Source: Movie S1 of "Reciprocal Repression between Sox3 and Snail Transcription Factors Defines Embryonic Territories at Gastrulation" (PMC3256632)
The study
The authors electroporate cultured chick embryos to change the activity of two transcription factors, Snail2 and Sox3, and test what each does to gene expression and to cell behaviour at gastrulation, near the primitive streak.

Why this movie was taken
It is the control for the time-lapse series, with GFP alone and no Snail2 or Sox3 construct. Embryos were electroporated at stage HH2 on the left side of the epiblast; the right side was not electroporated. Green is GFP and marks cells that took up the plasmid; it does not report Snail2 or Sox3. Live confocal imaging, single panel, at 38°C, from stage HH3+ to HH5, starting 6 h after electroporation, one picture every 10 min for 8 h. The file has 42 frames, only about 14 distinct, so the interval between distinct frames is uncertain. No clock or scale bar is visible. A thin diagonal green line is drawn on the frames; it probably marks the midline, as the dotted lines in the matching figure do, but no label says so.

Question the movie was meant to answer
How do GFP-labelled control epiblast cells near the primitive streak behave over this period, and where do they go?

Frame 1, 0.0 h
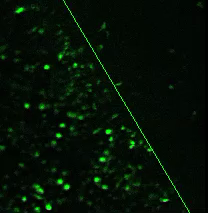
The system is the gastrulating chick epiblast, an epithelial sheet that supplies all three germ layers. In other studies of chick embryos, cells fated to become mesoderm or endoderm converge on the midline primitive streak, breach their basement membrane, loosen their junctions, ingress and migrate away beneath the sheet. Epiblast cells that do not ingress form ectoderm, including neural plate. Snail2 is linked to the ingressing, mesenchymal state and Sox3 to the epithelial, neural-competent one. Here neither is altered, so GFP simply tags cells, and the movie asks where normal epiblast cells go from HH3+ onward.

Six hours after electroporation, the left epiblast is a mosaic: labelled cells are scattered among unlabelled neighbours, right up to the drawn line, which probably marks the midline. Brightness varies widely, probably because cells took up different amounts of plasmid, though depth could also contribute. Many bright cells look compact and rounded, while some dimmer ones are elongated, but one plane cannot tell epithelial cells from ingressed ones. The right side is nearly empty, apart from a few faint cells across or beyond the line. These may have crossed already or been labelled by stray plasmid. Labelling is thus still strongly one-sided, giving a clear baseline for tracking movement toward or across the midline.

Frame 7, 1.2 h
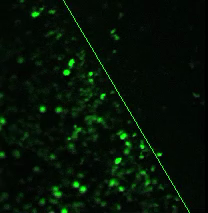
The labelled epiblast moves mostly as a coherent sheet, with small rearrangements inside it. Most cells keep their neighbours as the left field advances toward the drawn line. That advance is slow at first, then abrupt, and faint contralateral cells are displaced too, so much of the jump is probably embryo or stage displacement. Because the line stays fixed, the cell that ends just beyond it is weak evidence of midline crossing.

Relative motion is more telling: several cells near the line advance less than lateral ones, so the labelled population narrows slightly against it. This fits medial convergence toward the streak, although rotation or tissue distortion could contribute. Two bright cells in the upper left population also draw closer over both phases, suggesting local rearrangement.

Farther down, two compact cells give way to an irregular patch with small fragments, perhaps from blebbing, death or a focus change. Across the line, one cell rounds up and a pair later lies nearby, possibly after division. Neither shows ingression.

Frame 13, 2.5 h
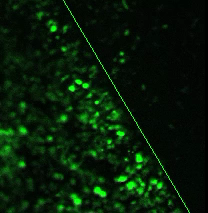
The labelled epiblast still converges on its midline, but the first bright cells now turn back and leave it. Cells on both sides share a displacement parallel to the drawn line, probably partly embryo or stage movement. On top of that, lateral labelled cells close in on the line, and the faint contralateral pair shifts slightly toward it. A rigid slide would not bring the two sides together; medial flow toward the streak would, although rotation or tissue deformation may add to it.

The two bright upper cells meet in a tight cluster, then separate as three cells, probably through division. As the cluster opens, one of them retreats from the midline by more than a cell diameter, and a bright cell in the lower cluster does the same, while lateral neighbours still approach. The authors' tracking movie of this recording follows these cells as ingressing and then migrating away. Ingressed mesoderm starting outward is therefore the likeliest reading, though this plane shows neither depth nor ingression itself.

Labelled cells now crowd along their side of the line, especially in its lower half, with no sustained invasion of the other side. The cell earlier seen just beyond the line has no clear counterpart there now. More dim cells are visible, from GFP accumulation or changed focus.

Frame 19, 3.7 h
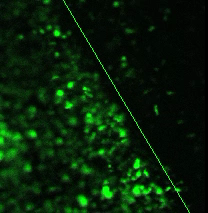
The two opposing streams are now unmistakable. Lateral cells, mostly dimmer and broader, keep advancing toward the presumed midline together, as expected of converging epiblast. Meanwhile two of the three bright upper cells, and a bright cell in the lower cluster, keep moving away from it, each by about two to four cell diameters since 2.5 h; the lower one meets a bright pair travelling the other way. The sliding along the line has almost stopped, so drift hardly contributes, and neither drift nor rigid rotation can make neighbours pass in opposite directions.

In other chick studies, ingressed mesoderm migrates outward beneath medially moving epiblast [PMC7511600]. The outbound cells are probably such mesoderm, blurred into the same optical plane, but neither depth nor the act of ingression is shown.

The third bright upper cell becomes several smaller, dimmer bodies, through division or fragmentation. Small elongated cells now reach and just straddle the line low down, although elsewhere the strip right beside the line has lost labelled cells. More faint cells appear contralaterally, through limited crossing, accumulating GFP or changed focus. Most labelled cells remain on their own side.

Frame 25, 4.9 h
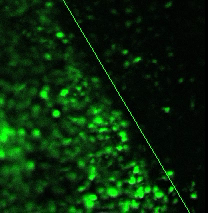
The two opposing streams persist, and some labelled cells now move outward on the far side of the midline as well. On the electroporated side, dimmer lateral cells keep creeping medially while three bright cells in the upper-middle group move steadily outward. In the lower cluster, an outbound cell passes the bright inbound pair it had met and separates from it. Such sustained passing makes two overlapping layers more likely, probably epiblast converging above and ingressed mesoderm leaving below, though depth is still not shown.

A low cell that straddled the line is now clearly beyond it and still moving away, another sits just across, and several contralateral cells also shift outward. Limited midline crossing is therefore likelier, probably by mesoderm dispersing from the streak to either side. Where the low crossing begins is uncertain, because the authors' tracking movie of this recording draws its line at another angle, through the lower cluster rather than beside it. The rise in faint contralateral cells could also reflect GFP accumulation or focus.

Small labelled cells fill a former gap beside the line, as continued medial supply would predict. One outbound cell has rounded up, perhaps for mitosis, but no division is seen.

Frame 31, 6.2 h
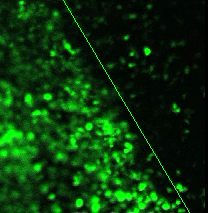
Labelled cells now disperse to both sides of the midline while the midline tissue itself begins to slide along its own axis. Sliding is fastest beside the drawn line, at about one and a half cell diameters since the previous distinct view, and roughly half that among the most lateral cells. This gradient points to axial deformation in addition to any embryo drift.

The three bright upper-middle cells continue outward, and another cell leaves the lower cluster outward past incoming neighbours. Across the line, several labelled cells, including the brightest, move away roughly perpendicular to it. Drift or rotation cannot drive both groups off the same axis, so bilateral spread of ingressed mesoderm is the likeliest reading, though no cell is seen ingressing.

Dimmer lateral cells still advance medially, whereas the cells nearest the midline, including a bright pair, travel along it at nearly constant distance. The labelled band beside the midline brightens without becoming clearly more crowded, so cells do not simply pile up there. Of the two low cells past the line, the farther keeps going to the field edge, but the nearer merely slides alongside, so it is weak evidence of crossing.

The outbound cell that had rounded up is now elongated and two-lobed, consistent with division. An inbound cell rounds up, perhaps entering mitosis.

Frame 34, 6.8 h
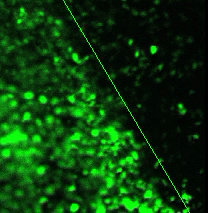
The midline tissue slides faster along its own axis while labelled cells keep leaving on both sides. Bright cells and clusters on the electroporated side of the line, and faint cells just across it, shift together mainly parallel to it. Several outbound cells on the electroporated side, and the brightest contralateral cell and its lateral neighbours, instead move nearly perpendicular to it, away from the midline. Simple drift would carry them all the same way, so the midline is probably deforming or moving relative to the flanking mesoderm. In other chick studies the node and streak regress posteriorly at about this stage [PMC3394114]; that could contribute, but the anterior–posterior direction is unmarked.

Medial supply continues more modestly: dim lateral cells still approach, and an elongated upper cell nears the line. The low cell past the line mostly slides along it again, and a small one straddles it, adding little evidence of crossing.

The rounded inbound cell stays round without dividing, so mitosis remains unproven. The bright pair beside the line loosens into separate bodies, suggesting rearrangement or division.

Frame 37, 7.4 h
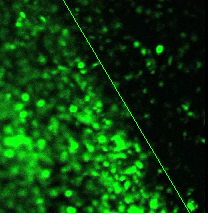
The midline tissue keeps sliding along its own axis with the same profile: fastest beside the drawn line, about half as fast among lateral cells on the electroporated side, and slowest far out on the other. That gradient suggests axial deformation on top of any embryo drift. Streak regression or axial elongation are plausible causes, but polarity is unmarked and a focus shift cannot be excluded.

Bilateral dispersal continues across this shear. Several bright cells on the electroporated side still move outward, the leading upper-middle ones more slowly than before, while the brightest contralateral cell and its neighbours move away on theirs, as ingressed mesoderm probably would. A joined contralateral pair loosens as it travels, suggesting weak cohesion or separating daughters.

Medial supply is slow for lateral cells, but the elongated upper cell parts from its rounded neighbour and reaches the line. Whether it will ingress or cross is unknown. The low cell already beyond the line only slides alongside, so it adds no evidence of crossing, and most labelled cells stay on their own side.

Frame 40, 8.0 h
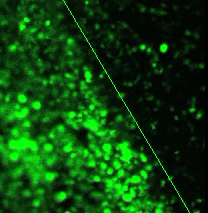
The control embryo ends its recording with the same three movements: lateral supply, axial sliding at the midline, and dispersal on both sides. Midline cells and the large bright cluster slide almost purely along the drawn line, while dimmer lateral cells move less and still drift medially. Several bright cells on the electroporated side move outward against this flow, and the brightest contralateral cell and its neighbours spread the other way. These opposed paths still favour ingressed mesoderm leaving beneath epiblast, but neither depth nor ingression is shown.

The elongated upper cell has probably become the small round body beside the line, so its contact was not the start of a crossing. Other elongated midline cells also give way to compact profiles, through rounding, division or a focus change. The low cell beyond the line slides largely out of view.

Overall, control cells converge and some disperse bilaterally, yet most labelled cells stay on their original side.

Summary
In the gastrulating chick epiblast, cells converge on the primitive streak; in other studies, those that ingress then leave beneath the sheet as mesoderm [PMC7511600]. Here GFP tags a left-sided mosaic of control cells. At 0.0 h labelled cells lie scattered up to the presumed midline, with only a few faint cells beyond it. By 2.5 h lateral cells have drawn closer and crowd their side, on top of embryo or stage movement, and the first bright cells have turned back. From then on bright cells travel outward past dimmer neighbours still coming in, so the population is not one coherent sheet. By 4.9–6.2 h labelled cells disperse on both sides, and midline tissue begins to slide along its own axis, faster than the flanks. From 6.8 to 8.0 h this slide is strong, while slower medial supply and bilateral dispersal continue. The outward movers are probably ingressed mesoderm leaving beneath converging epiblast. Most labelled cells remain on their original side.

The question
Control cells first converge on the presumed midline, and some then reverse and migrate away. Of the four cells in the authors' tracking movie of this recording, three turn back at about 2.1–2.5 h and move outward for hours; the fourth converges, then travels along the midline to the end. The authors describe such tracks as ingression and migration. In their tracking movie of Sox3-overexpressing cells, by contrast, cells reach the midline region and run along it without a sustained outward return, which supports reading the control reversal as ingression. Contralateral labelled cells are far more numerous at 8.0 h than at 0.0 h, from about 6% to about a quarter of those detectable, and a low cell moves clear of the line at 4.9 h, so some crossing is likely. However, accumulating GFP, focus and a fixed line on moving tissue prevent counting it, and the tracking movie draws its line at another angle. No frame shows a cell ingressing, its depth or its fate.

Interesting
First, with the line drawn here, the area just across it holds more labelled cells beside the upper midline than the lower at 7.4–8.0 h, although labelled cells are densest on the lower electroporated side. With the line from the authors' tracking movie this contrast disappears, because part of the lower cluster then lies across it. A level-dependent difference in crossing is therefore a low-confidence idea. Marking the streak itself, then photoconverting small groups at defined levels with z-stacks, would test it.

Second, midline tissue slides faster than its flanks from about 4.9–6.2 h, reaching about one and a half to two cell diameters between distinct views. This could be streak regression or axial elongation. I am fairly confident of the shear but not of its cause. Sox3-overexpressing cells in the authors' tracking movie also run along the midline, so such movement may not require ingression. Tracking all nuclei alongside the node and a fixed reference would separate tissue deformation from drift.

Third, inbound and outbound cells pass each other from 2.5–3.7 h, which suggests two layers moving independently. Confidence is moderate. Membrane-GFP z-stacks, followed by laminin staining of the tracked cells, would show whether a basement membrane separates them; E-cadherin would be a poor marker, because it persists in chick streak and medial mesoderm [PMC3071786].

